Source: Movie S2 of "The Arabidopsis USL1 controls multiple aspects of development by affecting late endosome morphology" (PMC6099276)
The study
The authors found an Arabidopsis thaliana mutant, usl1, with unflattened, small leaves. They ask what the USL1 protein, which resembles yeast Vps38p and human UVRAG, does in plant development and membrane trafficking, and where it sits in the cell.

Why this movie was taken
It compares USL1 with VPS29, a core component of the retromer, a complex that retrieves cargo proteins from late endosomes. Plants are usl1-1 mutants carrying USL1-GFP under its own promoter (which restores normal growth) and VPS29-RFP under the 35S promoter. Left panel: USL1-GFP (green). Middle: VPS29-RFP (red). Right: merge. Fluorescence was imaged on a Zeiss LSM 710; the tissue is not stated for this movie. There are 10 frames; the clock above each panel runs from 0 to 2 min 19.4 s, about 15.5 s per frame if evenly spaced. The separate clock in the top right corner appears to be playback time. The scale bar is given as 60 µm, but this looks too large for the cells shown, so treat it as uncertain.

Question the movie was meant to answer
How do the positions of USL1-GFP and VPS29-RFP in the cell compare over time?

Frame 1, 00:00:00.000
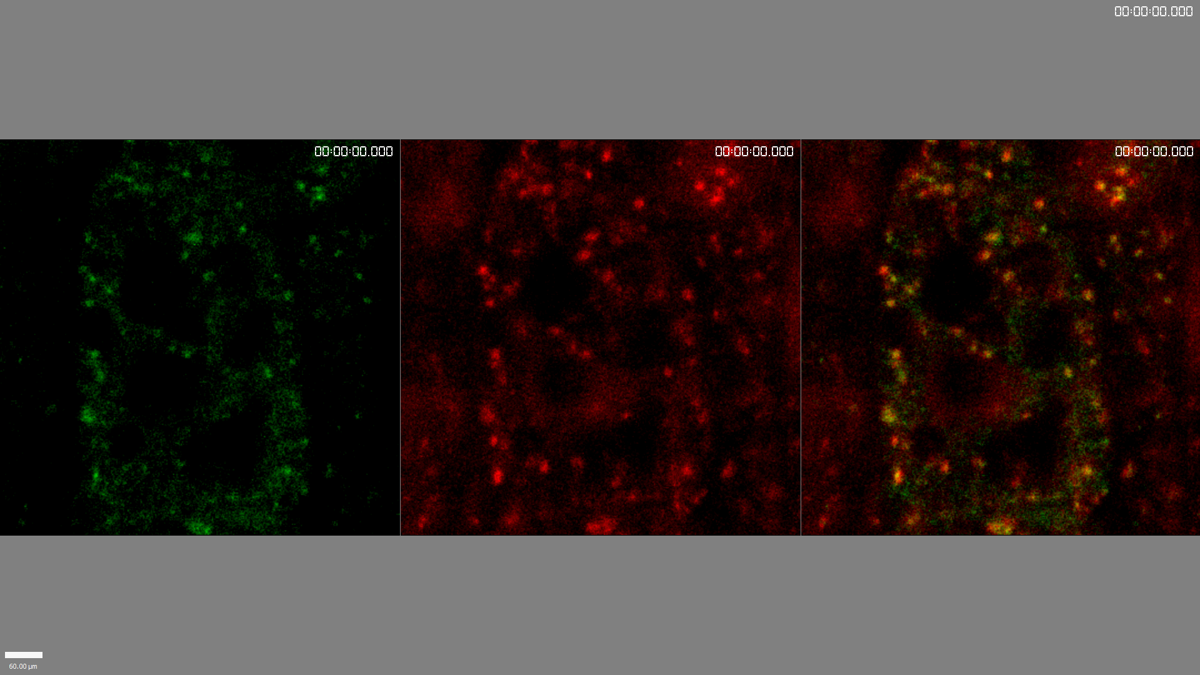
In plant cells, late endosomes (multivesicular bodies) sort proteins either onward to the vacuole or back for reuse. VPS29, with VPS26 and VPS35, forms the retromer core that retrieves cargo; in Arabidopsis roots and embryos it lies mostly on multivesicular bodies, with smaller shares at the trans-Golgi network and Golgi (PMC11397296). Arabidopsis VPS38 assembles into a PI3-kinase complex (PMC6016017) whose lipid PI3P helps recruit sorting proteins, and USL1 probably acts in the same way. Because USL1-GFP restores growth, its location should reflect working protein.

At the start, the central cell's cytoplasm forms a thin layer and strands around dark vacuoles. Both proteins concentrate on small bodies in it, probably late endosomes: in the study's companion movie most USL1 bodies also carry the late-endosome marker RABF2a. Here about 60% of the brighter bodies of either kind carry the other protein, far above chance, including a row along one strand and several along the edge from which that strand runs. The strand separates a signal-free vacuole from a rounded area with VPS29 haze, no USL1 and a darker centre, probably the nucleus and nucleolus rather than a second vacuole. Neighbouring tissue shows VPS29 bodies mostly with little USL1, perhaps because the 35S promoter drives VPS29 strongly. One frame cannot show shared movement or direct binding.

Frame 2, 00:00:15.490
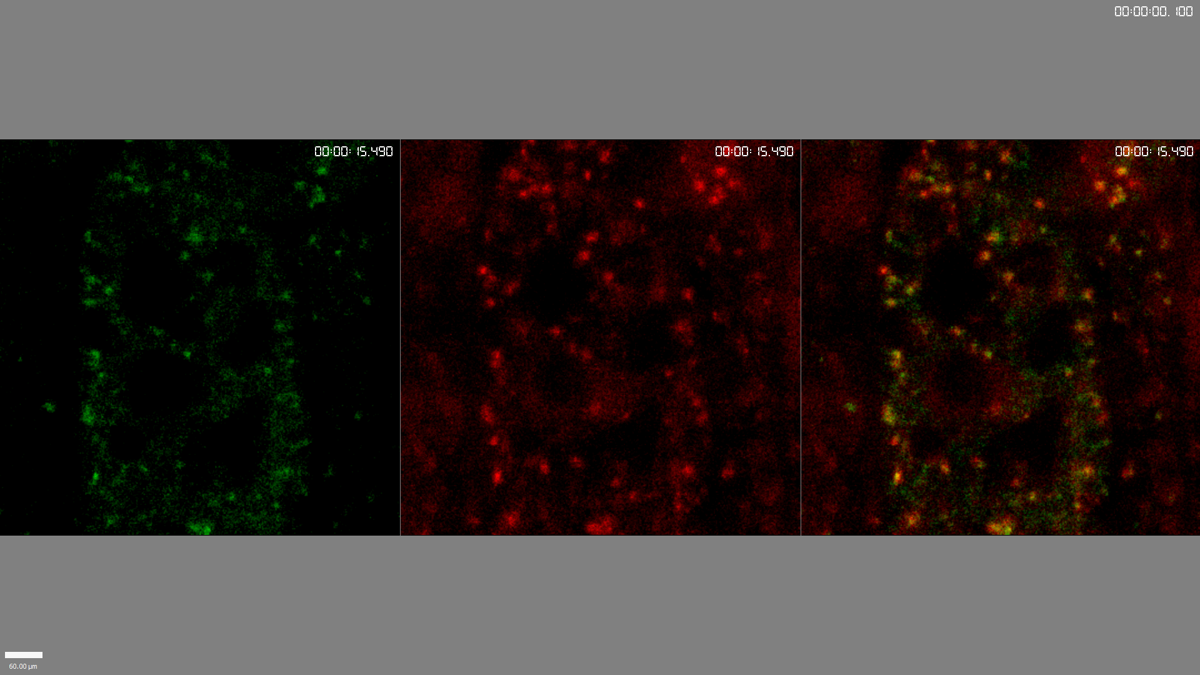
Most late endosomes hold their places over these 15 s: about nine in ten of the central cell's shared bodies are still there with both proteins. The row along the strand between the vacuole and the probable nucleus, the bodies along the cell edge and the tight cluster in the neighbouring tissue all keep nearly the same arrangement. Plant endosomes can travel quickly along actin, so these are probably tethered or confined in the thin cytoplasm, though short excursions between frames would be missed. Shared position that lasts this long makes chance overlap of passing bodies less likely, but stationary bodies cannot show that the proteins travel together, and individual molecules could still be exchanging.

One body in the tissue beside the central cell, barely detectable before, now carries clear USL1 but little VPS29. It may have drifted into focus or recruited USL1; either way, the two proteins do not always occur in the same proportions.

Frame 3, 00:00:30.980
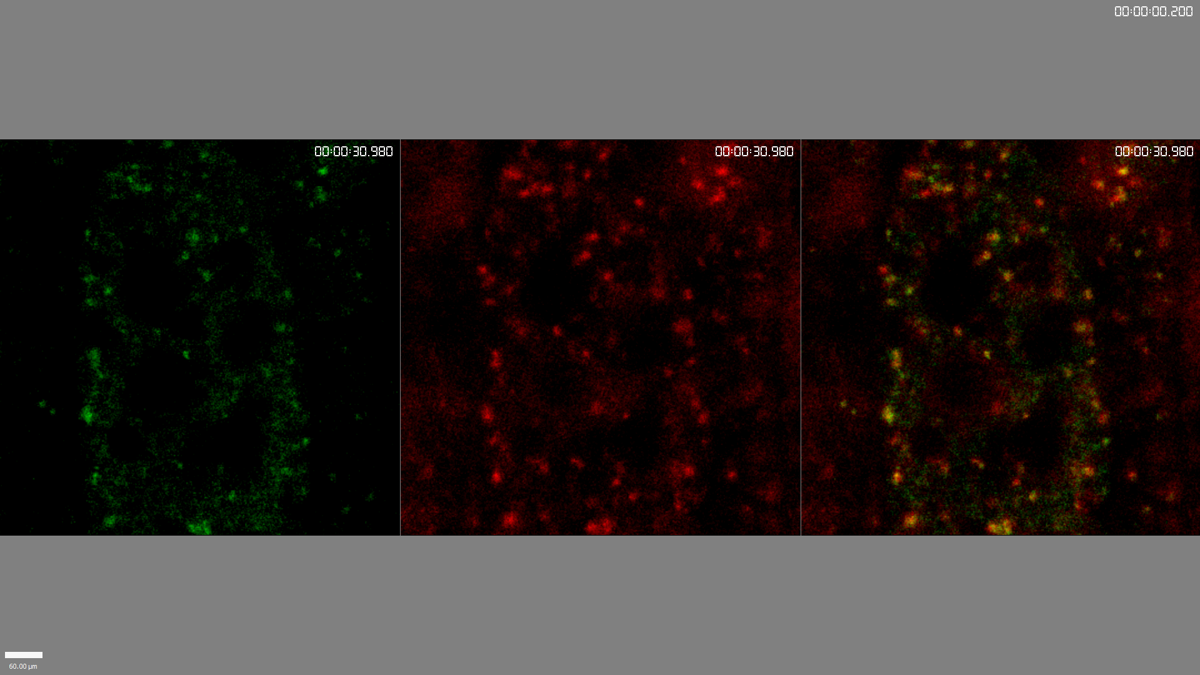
Most late endosomes still stay put, and USL1 and VPS29 remain together on about three-quarters of the bodies that shared them 31 s ago; those along the cell edge keep their order and much of their overlap. Such persistence suggests that both proteins are stable residents of these membranes, or are continually replaced there, since molecular exchange would not show here.

The strand between the vacuole and the probable nucleus is less static. Its middle body has lost nearly all detectable USL1 and about half its VPS29, leaving a faint VPS29 trace in place, while its two neighbours have scarcely shifted. The endosome may be leaving the optical section, or USL1 may be lost faster than VPS29; the VPS29 haze of the probable nucleus is also weaker, which fits a focus change or bleaching.

In the neighbouring tissue, two smaller bodies now lie close to where the single USL1-rich one sat. Both carry USL1, and VPS29 is now visible on at least one, so the earlier lack of VPS29 did not last at this site. They could be a pair previously too close to resolve, a divided endosome, or new arrivals; 15 s sampling cannot distinguish these.

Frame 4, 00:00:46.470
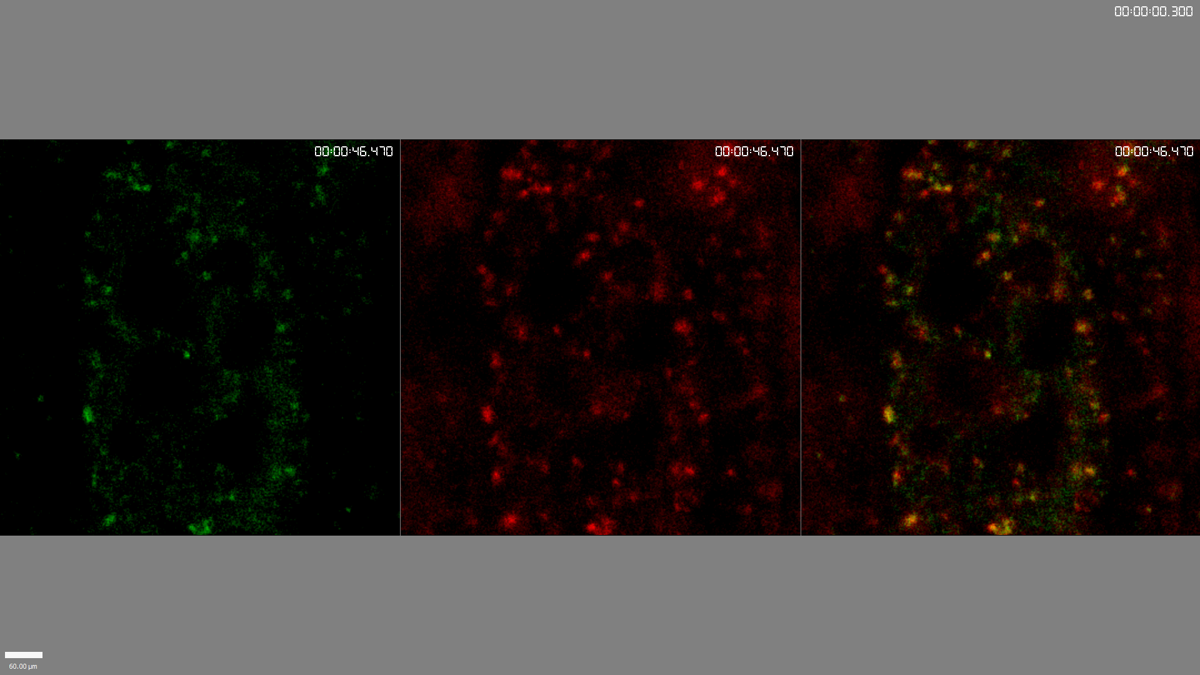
Most late endosomes remain confined, and USL1 and VPS29 still share roughly two-thirds of the bodies they shared at the start, 46 s ago. The brightest shared body on the edge where the strand begins, and the last body of the strand's row, keep both proteins in nearly the same places. This extends the evidence for residence on common membranes but still does not show that the two bind each other or travel together.

The shared composition may not be fixed. On another body of that edge, USL1 falls by about half while VPS29 declines less. USL1 could be leaving the membrane, but focus, bleaching or noise could explain this in so dim a signal. On the opposite edge, a shared body instead brightens in both signals without moving. Joint recruitment is possible, but a small focus shift that brings it into the section is simpler, and bleaching alone could not produce it.

In the neighbouring tissue, the close pair has moved apart: one body remains nearby, and a fainter one lies about twice as far from it. The members may have drifted or been carried apart, but a different body entering focus is equally possible. A lasting attachment between them is less likely.

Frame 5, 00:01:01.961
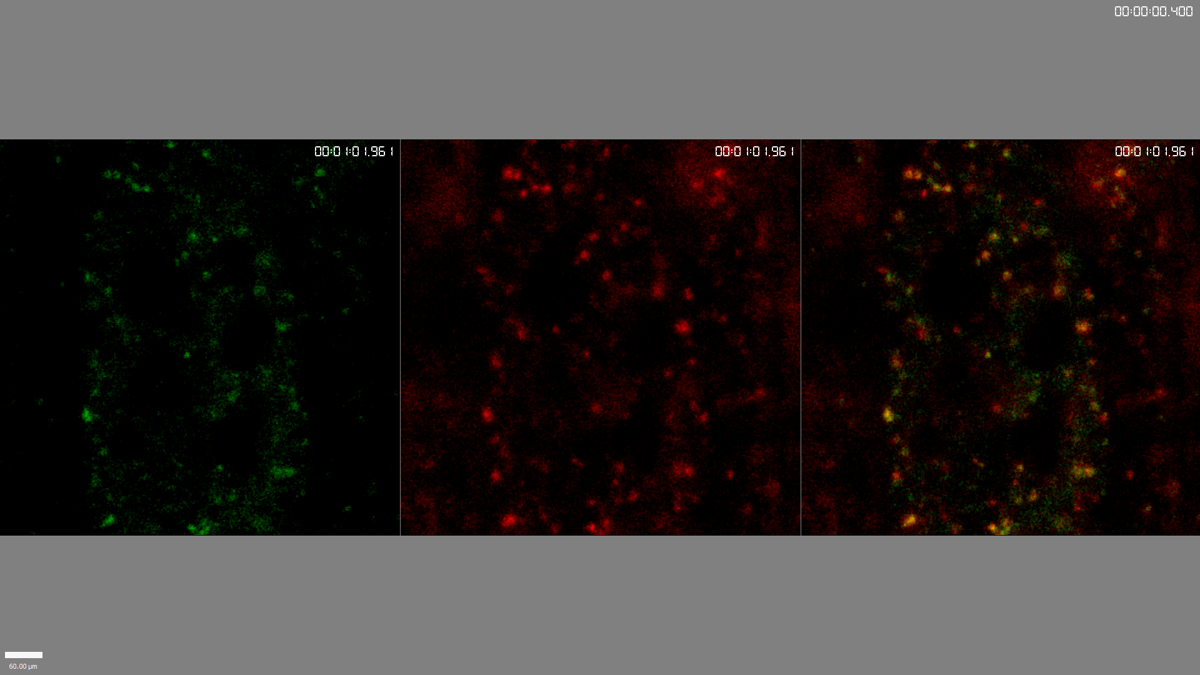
About half of the late endosomes that shared USL1 and VPS29 at the start still do so in place after a minute. The brightest body on the strand-side edge and its counterpart on the opposite edge have barely moved, so chance meeting is an unlikely reason for their overlap. They are confined, however, and still do not test whether the two proteins travel together.

The losses and gains are uneven. Both signals weaken across much of the cell, VPS29 no less than USL1, yet the lower of the shared bodies on the opposite edge strengthen. Uniform bleaching alone cannot do both, so the optical section has probably shifted within the cell. A few bodies, including one by the upper inner strand, now look richer in VPS29; USL1 release or noise could explain that.

In the neighbouring tissue, the remaining USL1-bearing body has about halved and its companion is barely detectable, probably leaving focus. On the opposite side, VPS29 still forms a streak ending in a bright body, already present 15 s ago and now more sharply outlined. Its persistence argues against an endosome caught moving during one scan; a tubule or a thin strip of labelled cytoplasm remains possible.

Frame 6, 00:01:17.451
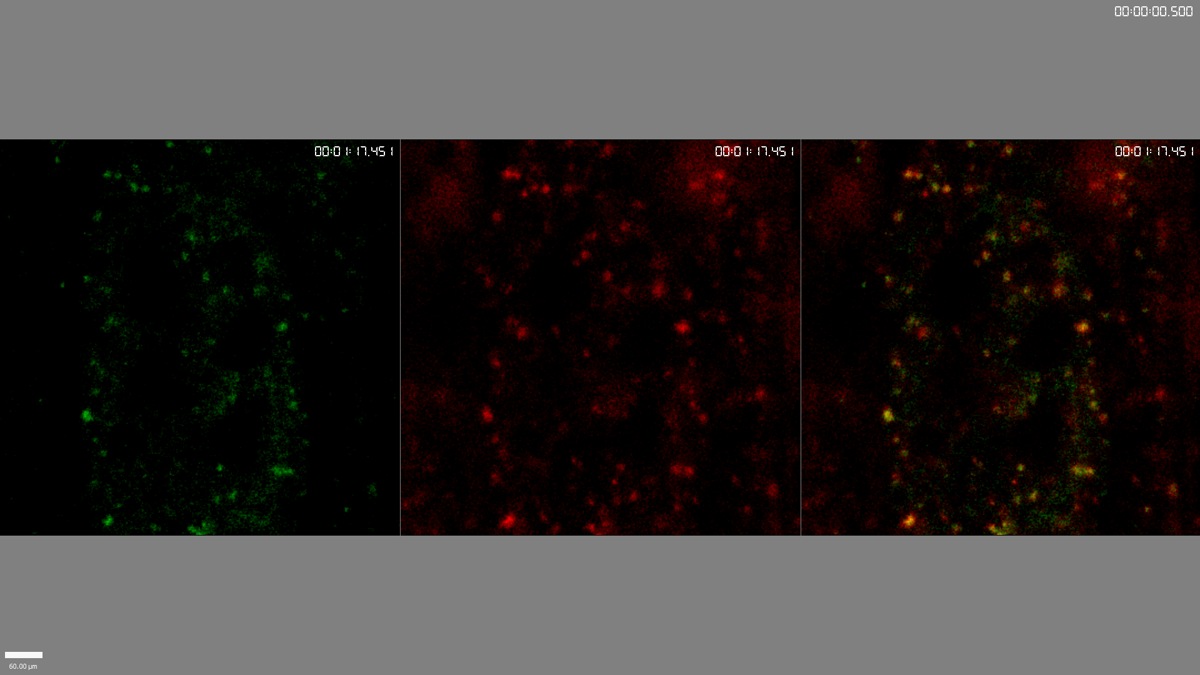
Over this interval most shared late endosomes stay in place with both proteins, although fewer than half of those seen at the start remain by 77 s. The brightest bodies on both edges of the central cell and the pair low on the opposite edge have scarcely moved, so for these the two proteins share a lasting compartment, even if individual molecules are exchanging.

The cell is not fading evenly. The lower pair and the bright body on the opposite edge gain both signals, while the strand beside the probable nucleus loses most of its USL1 and the nucleus its VPS29 haze. Opposite changes at opposite sides, with bodies fixed, fit a focal plane tilting or drifting through the cell better than bleaching or one-way release of a protein, although bleaching may add to the losses. In the neighbouring tissue, a body beside the opposite edge formerly seen mainly by VPS29 now carries visible USL1 too; recruitment or focus could explain it.

The VPS29 streak has weakened but is still visible, and the body at its end stays and brightens, making a whole endosome sweeping past unlikely; a tubule or cytoplasm partly in focus remains possible.

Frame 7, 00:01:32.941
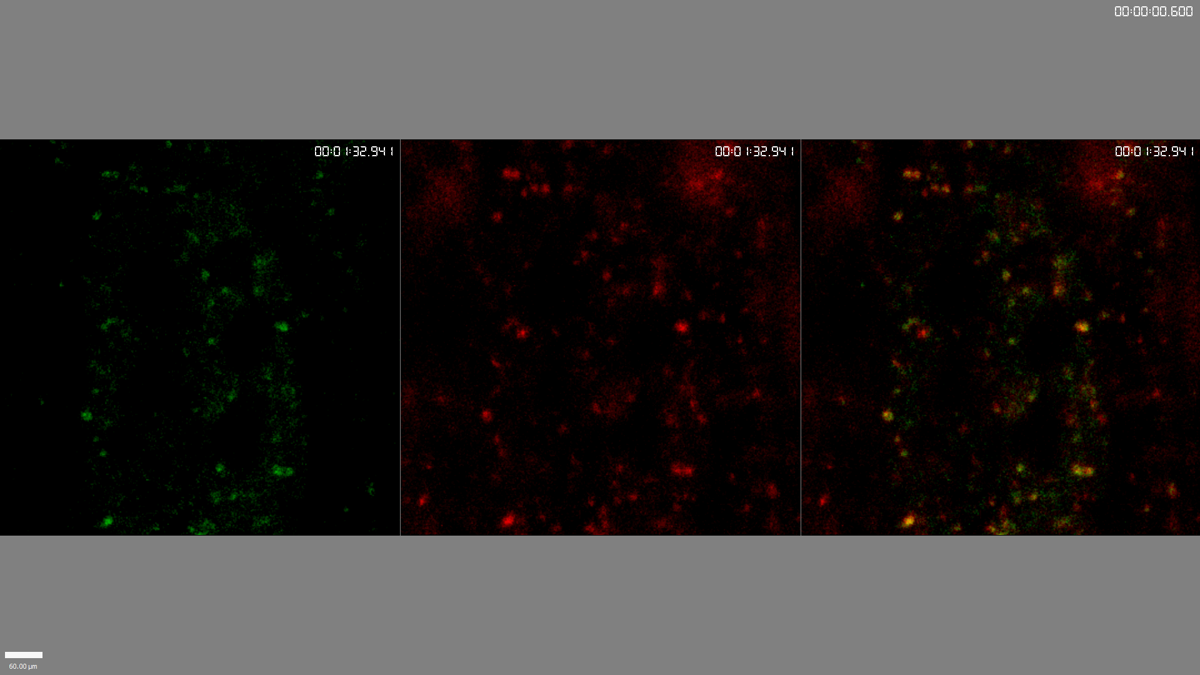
Most late endosomes visible 15 s ago stay confined and keep USL1 and VPS29 together at 93 s, but only about a third of those shared at the start are still detected. The bright body on the edge opposite the strand and the pair lower on that edge have barely moved and have brightened severalfold in total. On the strand-side edge, the brightest shared body dims in both signals without shifting. Parallel dimming on one edge while the other brightens fits a focal change better than selective release of one protein, although bleaching could contribute.

Near where the strand meets its edge, two bodies have become distinct side by side, one rich in USL1 and the other in VPS29. They could be endosomes with different balances of the two proteins, or separate compartments.

Beside the upper inner vacuole, VPS29 now forms a short column joining a persistent body to cytoplasm that was only diffusely labelled before. Retromer can act on tubules, but USL1 haze fills the same area, so a cytoplasmic strand coming into focus is at least as likely. In the neighbouring tissue, a VPS29 body with little detectable USL1 has become clearer, by arriving or by entering focus.

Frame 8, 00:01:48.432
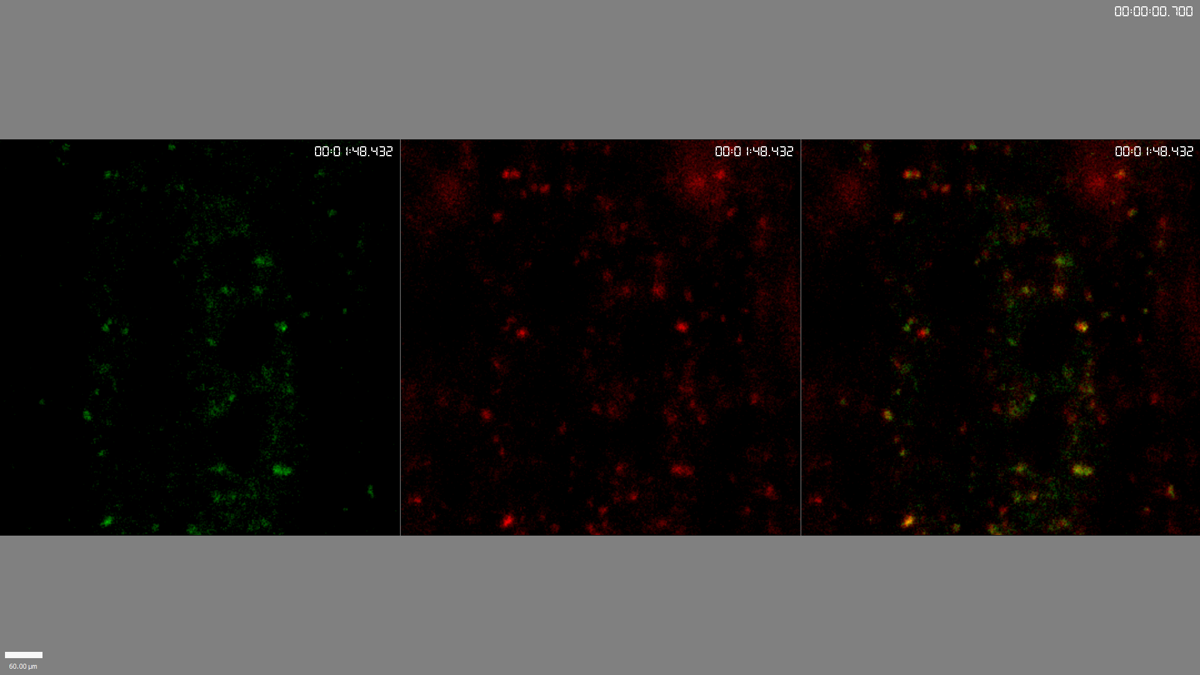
About two-thirds of the shared late endosomes visible 15 s ago keep both proteins in place at 108 s, including the brightest body on the edge opposite the strand and the pair below it. Beside the upper inner vacuole, the VPS29 column now resolves into two bodies, one at each end with only a faint link. USL1 marks both, and at the upper one its former haze has become compact. This weakens the earlier tubule reading: two neighbouring endosomes in a cytoplasmic strand, the upper one coming into focus, fit better.

The balance shifts in different directions. On the strand-side edge, several upper bodies lose much of their USL1 while VPS29 persists more, yet the USL1-rich body near the strand's start gains USL1. An inner-strand body loses USL1 and some VPS29. In the lower pair, only one member loses VPS29, while both keep or gain USL1. Bleaching of USL1-GFP alone would not explain these patterns; independent exchange on the membrane could, but so could noise and slight focus changes in such dim signals. Joint travel remains untested.

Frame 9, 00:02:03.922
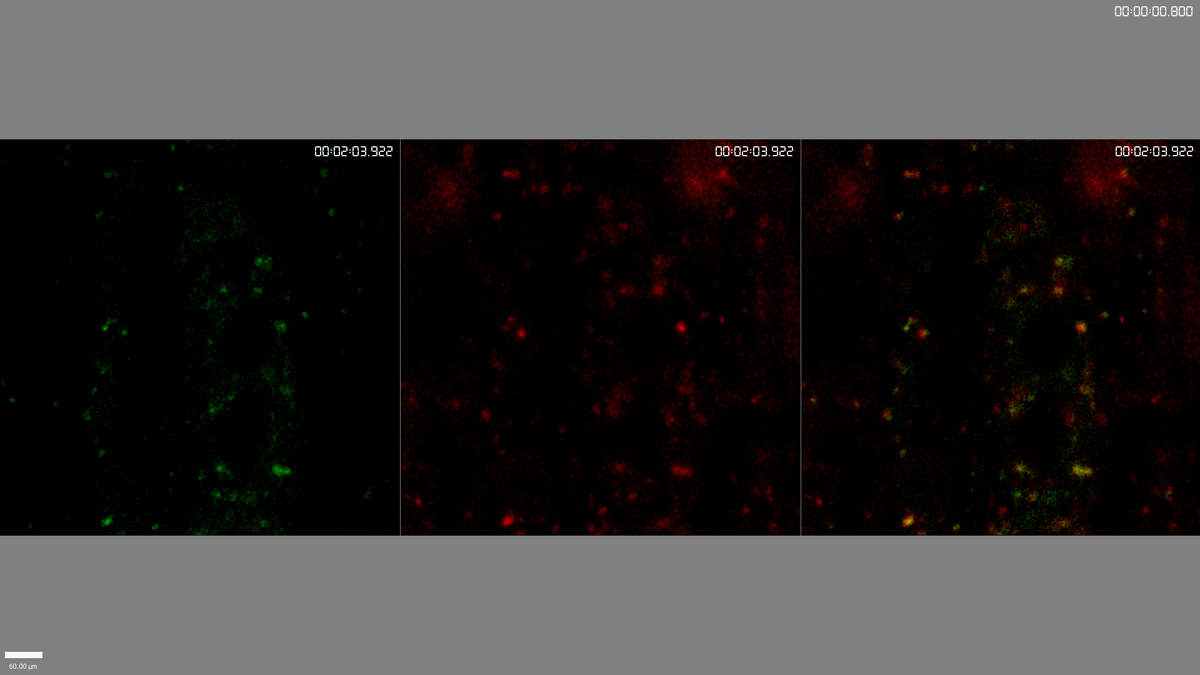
About two-thirds of the shared late endosomes visible 15 s ago remain in place with both proteins at 124 s; the rest have dimmed below detection in one signal or both. Beside the upper inner vacuole, both bodies persist and the upper one now carries clearer VPS29 as well as compact USL1, supporting two endosomes rather than a tubule.

The changes in balance are not sustained in one direction. In the lower edge pair, the member that had lost some VPS29 now shows slightly more, so that weakening was probably focus or noise rather than progressive release. On the brightest body of that edge, USL1 dims while VPS29 stays strong; USL1 may be leaving, but one interval of weak signal cannot show this. Elsewhere, several bodies dim in both signals, which fits focus change or bleaching.

In the tissue beyond the strand-side edge, the single body seen 15 s ago is no longer where it was. Two bodies carrying USL1 and VPS29 now lie on either side of that spot, one farther from the cell and a fainter one nearer. One may be the same endosome moved, but two others entering focus are equally plausible, so joint travel remains unproven.

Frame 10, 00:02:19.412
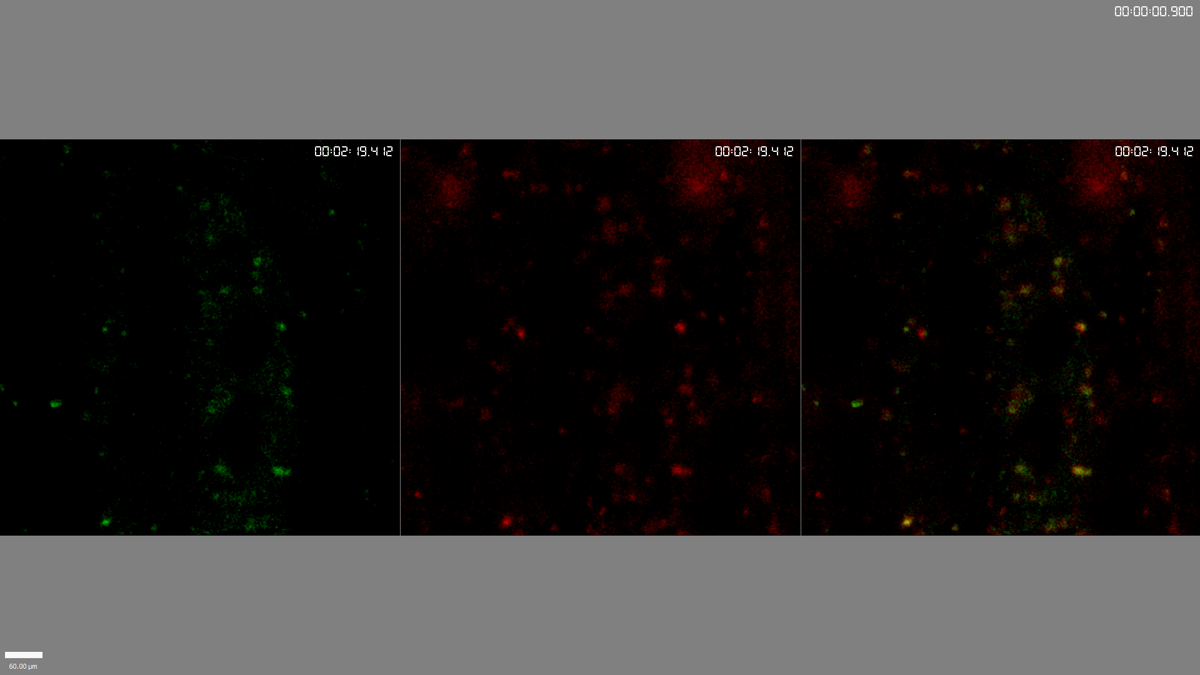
USL1 and VPS29 still share the confined late endosomes that remain in view at 139 s, only about a tenth of those shared at the start. The brightest body on the edge opposite the strand, the pair lower on that edge and the two beside the upper inner vacuole keep both signals. The brightest body retains USL1 after its earlier dimming, which argues against complete release. On the strand-side edge, the cluster dims in USL1 and partly in VPS29, as focus change or bleaching could produce.

The clearest change is in the tissue beyond that edge, where strong USL1 now marks a spot that held only a faint body with both proteins. VPS29 there stays weak. The endosome may have gained USL1 without a matching gain in VPS29, or a USL1-rich body may have arrived; its short, stretched shape could reflect movement during the scan or two close bodies.

Among the brighter bodies in view, roughly half to 60% carry both proteins throughout the movie, so the overlap is extensive and stable as the population in view changes, but incomplete and varied in proportion. Direct binding and joint travel remain unshown.

